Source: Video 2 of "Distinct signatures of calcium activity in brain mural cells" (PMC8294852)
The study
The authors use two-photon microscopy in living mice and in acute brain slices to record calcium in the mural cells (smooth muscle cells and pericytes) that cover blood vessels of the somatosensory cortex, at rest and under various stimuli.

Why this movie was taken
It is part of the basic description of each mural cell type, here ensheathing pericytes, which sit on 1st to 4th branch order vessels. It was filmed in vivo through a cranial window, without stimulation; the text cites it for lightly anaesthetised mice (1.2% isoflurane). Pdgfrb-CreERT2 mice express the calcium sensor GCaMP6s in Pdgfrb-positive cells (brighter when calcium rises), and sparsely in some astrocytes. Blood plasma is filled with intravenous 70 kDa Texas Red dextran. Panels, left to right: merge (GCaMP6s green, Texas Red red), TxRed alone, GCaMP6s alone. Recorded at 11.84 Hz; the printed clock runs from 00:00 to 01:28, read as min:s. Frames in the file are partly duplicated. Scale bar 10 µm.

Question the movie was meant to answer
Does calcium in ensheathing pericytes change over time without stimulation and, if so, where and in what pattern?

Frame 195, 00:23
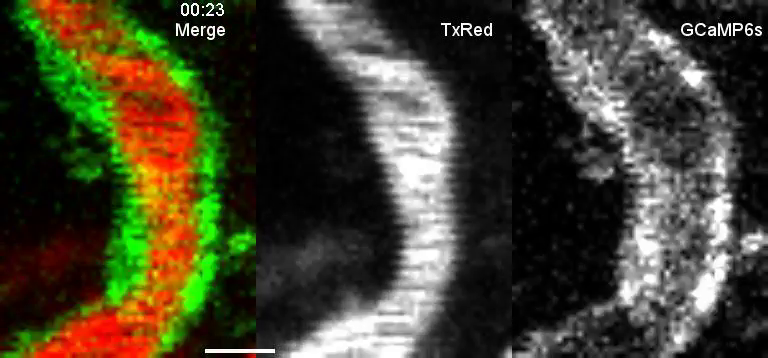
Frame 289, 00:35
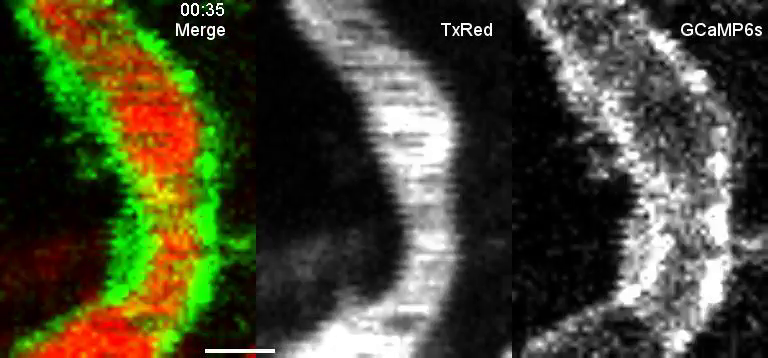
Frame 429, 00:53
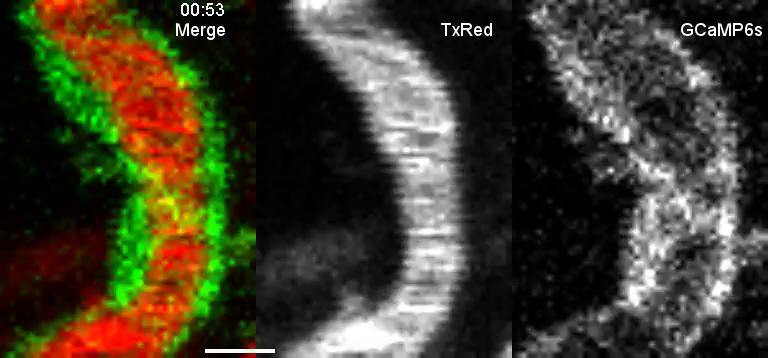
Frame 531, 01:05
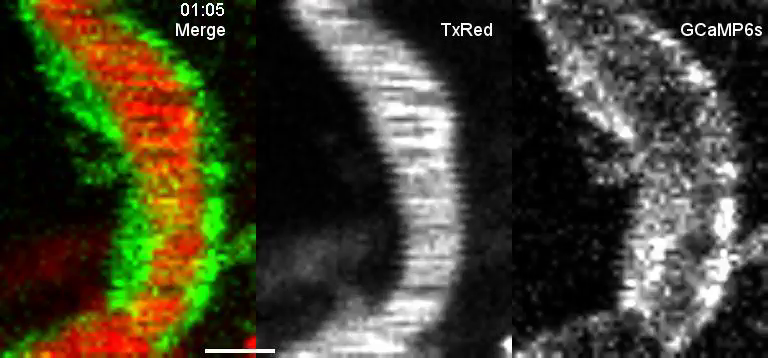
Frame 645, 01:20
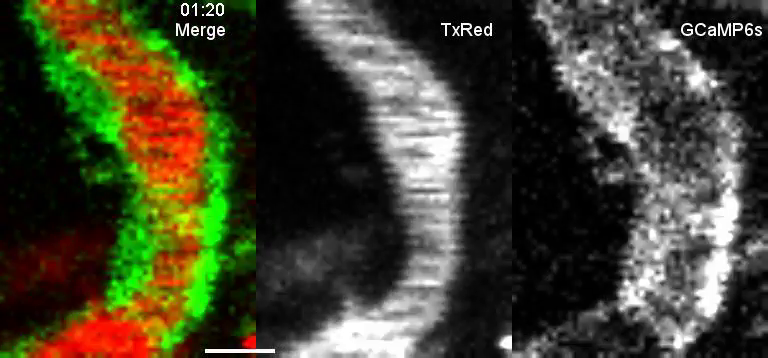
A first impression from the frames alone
The weak contraction at 00:52 arrives on schedule: timing is kept while strength fails. In the kymograph, the narrowings from about 00:29 to 00:52 are evenly spaced. Band centres lie near frames 240, 302, 363 and 425, about 7.5 s apart, and the last of these is the shallow event. The next full narrowing follows sooner (near frame 472, about 6 s). The sheath therefore seems to have kept its beat while recruiting only part of the calcium and contraction. An inference is that the rhythm is set elsewhere (upstream arteriole, another segment, or a membrane or store oscillator) and that the strength of the visible cells' response varies separately. The notes use this event only for calcium-force scaling, not for timing. With few cycles, chance spacing is possible.

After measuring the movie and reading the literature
Weak vessel squeeze: timing match looks like chance
A tiny brain vessel that squeezes every 4.5 to 9 seconds gives one unusually weak squeeze, and although it seems to arrive on time, the rhythm is too irregular, and the match too dependent on how it is timed, to show that a separate clock keeps the beat.

Two needed tests cannot be run. There is one weak squeeze among twelve, so its phase cannot be compared with other weak squeezes, and the parent arteriole is not identifiable in view. What sets the rhythm is therefore untested, and everything below concerns one vessel.

This small cortical vessel narrows rhythmically under its ensheathing pericytes. Lumen width and sheath calcium give the same twelve events. The narrowing at 52.2 s is the shallowest of the twelve, and its calcium peak is the lowest. Its rise from the preceding trough is not the smallest: two others, on raised baselines, are smaller. The three intervals before it, 7.9, 7.2 and 7.7 s, are even, as the first reader said, and the next is 5.9 s.

The step from this to a preserved clock is not supported. The eleven intervals run from 4.5 to 8.7 s. A fixed period fits them no better than shuffled intervals do, and the weak event sits 1.5 s off it. The match also depends on the marker. By width minima the event is within 0.2 s of a prediction from the last two or three intervals; by calcium onset it is more than 1 s late. By minima such an even run has p = 0.026 at this place but turns up anywhere in 20% of shuffles; by onset, 9% and 60%. The film ends with a late beat, about 11.3 s after the one before. With so few cycles, a loose outside rhythm is not excluded.

The weak event lies in a dilated, low-calcium stretch. A passing drop in drive would explain that, but this is inference.

Spatially, the calcium peak was low in seven of seven wall patches. The rise was reduced in four and near normal or setting-dependent in three. Row sums put the loss mostly at the top and bend, where the signal is partly geometric. One event cannot establish separate recruitment of segments.

Of two other films opened, neither repeats the pattern: smooth muscle and a precapillary branch also give unequal events, with looser timing and no link between strength and phase.

The source paper appears to plot this recording in Fig. 2B, small peak included, without comment. Its supplements pool rate, amplitude and duration and do not examine cycle timing. Irregular intervals, and amplitude changing while rhythm persists, are already described for vasomotion. I commit to ordinary cycle-to-cycle variability, about 80% likely.

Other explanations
Main rivals, sharing the remaining 20%:
1. Outside or upstream rhythm with separate local gain (the reader's idea), about 10%. For: the weak cycle is present along the whole visible wall and some patches show a near-normal calcium rise. Against: no stable clock, late last beat, late by onset. The rhythm source is untested.
2. Relaxation oscillator where a small discharge shortens the next wait, about 5%. For: next interval 5.9 s. Against: over 11 pairs, bend calcium rise and next interval are unrelated (r = -0.06). Bend nadir width gives r = -0.36, in the predicted direction, since shallower narrowing goes with a shorter wait, but weak.
3. Focus or wall motion artefact, under 3% for the event itself. Bend fluorescence is partly geometric (inference). Against: lumen narrows less at all four levels.
Compatible contributor, not exclusive: incomplete spread from lower sheath to bend, about 10%. For: bend half-rise lags rows 240-290 by a median 0.33 s. Against: lag ranges 0.01-0.94 s at 0.25 s sampling, the top segment lags only 0.09 s, rows 200-290 and the side branch are reduced too, and the rise is preserved on topR but reduced on topL, which is a side difference and not an upward loss.

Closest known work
Nearest: PMC8294852 (opened; source). Same recording apparently plotted in Fig. 2B; rhythm, 0.1 Hz peak and an external-entrainment idea are given. Left over: only the reading of one small peak.
PMC10942987 (opened, passages): mouse cerebral arterioles, vasomotion frequency, SD of peak intervals (about 4-7 s in arterioles before injury) and amplitude measured separately; irregular timing is normal. Differs: SMCs, pentobarbital, no single-event phase test.
PMC13198173 (opened, passages; review): endothelial and astrocytic inputs change amplitude while rhythm persists; desynchrony can weaken oscillation without abolishing it. This is the general form of the reader's interpretation.
PMC4188025 (opened, passages): regular and irregular vasomotion with calcium in mouse ear arterioles. Differs in vascular bed and sympathetic drive.
PMC12491807 (opened, passages): ensheathing pericyte calcium at 0.05-0.1 Hz, number and amplitude lowered by nimodipine. No single-event timing in passages read.
PMC11023696 (search result only): visually entrained vasomotion.

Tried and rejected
Fixed clock: no better than shuffled intervals with 12 events or 13 onsets. Even-run test: significant only at the chosen place by width minima, not by onset. Bend calcium rise against next interval r = -0.06, nadir width against next interval r = -0.36, previous interval against calcium rise r = 0.45 and against nadir width 0.12, 11 pairs each. Travelling beat: lags too variable. Wall patches under six settings: left patches reduced, right ones setting-dependent. Videos 1 and 7: rhythm too irregular. Parent arteriole: not identifiable in view.

